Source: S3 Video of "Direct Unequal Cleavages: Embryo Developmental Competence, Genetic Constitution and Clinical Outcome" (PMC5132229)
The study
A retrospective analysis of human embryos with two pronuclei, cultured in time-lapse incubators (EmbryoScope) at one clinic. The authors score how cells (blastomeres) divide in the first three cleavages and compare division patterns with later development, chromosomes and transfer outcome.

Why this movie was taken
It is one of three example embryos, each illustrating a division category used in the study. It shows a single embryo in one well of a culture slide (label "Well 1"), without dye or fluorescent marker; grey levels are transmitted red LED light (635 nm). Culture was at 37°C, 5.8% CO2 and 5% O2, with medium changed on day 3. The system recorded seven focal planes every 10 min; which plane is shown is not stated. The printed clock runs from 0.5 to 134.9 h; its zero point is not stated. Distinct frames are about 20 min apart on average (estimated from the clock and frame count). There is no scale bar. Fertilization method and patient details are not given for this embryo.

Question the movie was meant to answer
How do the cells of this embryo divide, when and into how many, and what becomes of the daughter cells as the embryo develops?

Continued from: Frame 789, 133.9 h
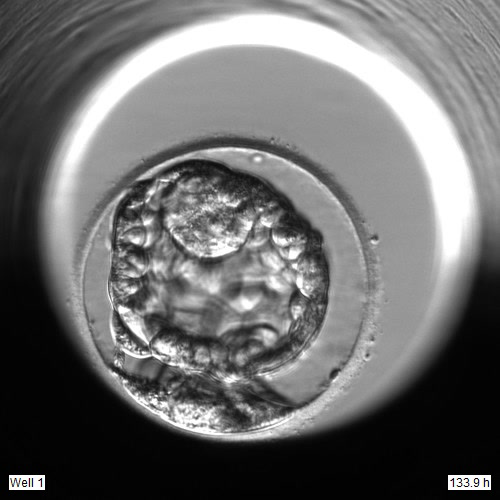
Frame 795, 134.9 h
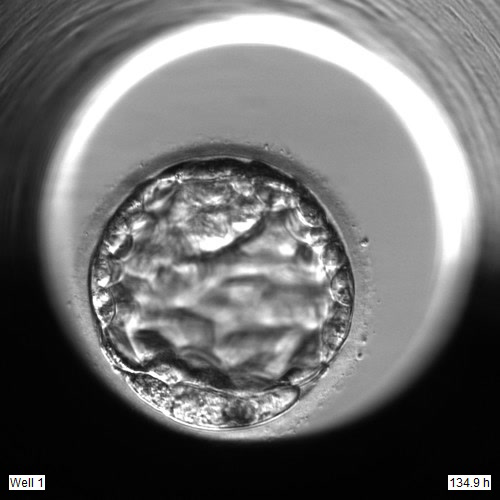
The blastocyst reseals and refills within an hour of its deepest collapse. It widens by about 20%, roughly 60–80% in volume, fastest until 134.6 h and slower once it nearly fills the zona. This recovery favours a brief junctional leak over lasting damage: Na⁺/K⁺-ATPase is probably again drawing water behind sealed junctions. The trophectoderm thins and smooths, although many cells remain domed.

The zona meanwhile keeps recoiling, narrowing by about 7%, so the perivitelline space closes from both sides. Its fluid was probably partly taken up by the embryo and partly pushed out through the porous zona.

The candidate inner cell mass stays rounded until 134.6 h, then becomes a broader, slanted dome, probably as its attached wall spreads. The tethers to the excluded cells are no longer visible; those cells remain outside, pressed into a smoother-edged crescent.

Despite uncertain early cell counts and excluded cells, this embryo formed a blastocyst that repeatedly reinflates; it ends the movie unhatched.

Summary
A zygote divides its stored cytoplasm into blastomeres without growth, then uses adhesion and probably ion-driven water transport to build a blastocyst. Two pronuclei were side by side by 12.6 h and vanished together between 22.3 and 22.6 h. Cleavage followed at 24.6–24.9 h, 36.9–37.6 h and 50.6–53.3 h, leaving six visible blastomeres and probably about eight in all. After a pause of about 27 h, perhaps reflecting genome activation or checkpoints, two sisters divided together at 78.0–78.4 h and others followed.

Most cells compacted by 88–90 h, partly loosened by 95.4 h and recompacted by 99.0 h, while at least one granular cell stayed outside. Fluid spaces opened from 104.7 h, and outer cells flattened into probable trophectoderm. A candidate inner cell mass had gathered by 116.0 h. The blastocyst partly collapsed around 109.7, 113.7 and 120.9 h and dipped briefly at 123.6 h. It expanded rapidly from 121.6 to 127.2 h, then collapsed most deeply between 133.6 and 133.9 h. It had largely refilled by 134.9 h, unhatched, with excluded granular cells pressed against the zona.

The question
The movie answers partly. The first cleavage most likely gave two cells (24.6–24.9 h). The lineage that divided first gave two, then four (36.9–37.3 h; 50.9–53.3 h). The other lineage showed two lobes at 37.6 h, one outline with a persistent band at 39.6 h, several unequal parts at 50.6–50.9 h and two smoother cells at 51.3 h. Those two hold only about an eighth of the egg's volume, so sisters hidden along the line of sight are the best explanation and furrow regression is unlikely. If this embryo made an unequal three-way division, this third cleavage of the late lineage is its most plausible place, but no such furrow is resolved. Later daughters can be followed only in part. Collectively, most joined the blastocyst, while some granular cells remained excluded (88.4–134.9 h).

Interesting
1. The excluded cell probably comes from the late lineage. A small blastomere of that lineage kept its place from 51.3 h, showed no clear furrow while its neighbours divided, and lay where the granular cell was left at 88.4 h. An abnormal third cleavage might have made it unfit to compact; in other human embryos, cells from abnormal later divisions were likewise left out (PMC5575028). Confidence is moderate for the origin, since cells overlap there, and low for the cause. Tracking all seven focal planes, then sequencing excluded cells, trophectoderm and inner cell mass separately, would test this.

2. Compaction partly reversed at 95.4 h, and one cell rounded out of the mass at 96.4–96.7 h before merging again. Mitotic rounding may temporarily outcompete adhesion. I am fairly sure of the loosening, but not of its cause. Live chromatin and membrane imaging could show whether the protruding cells were in mitosis; myosin and E-cadherin imaging could separate contractility from adhesion.

3. The blastocyst refilled after each collapse, gaining about 60–80% in volume within an hour of the deepest, which itself took no more than about 20 minutes. Brief junctional leaks may relieve pressure without lasting damage, although repeated collapse is associated with aneuploidy in other human blastocysts (PMC11247853). Recovery is clear; the mechanism is a guess. Extracellular dextran and junction imaging could detect leaks, while ouabain could test whether refilling needs Na⁺/K⁺-ATPase.

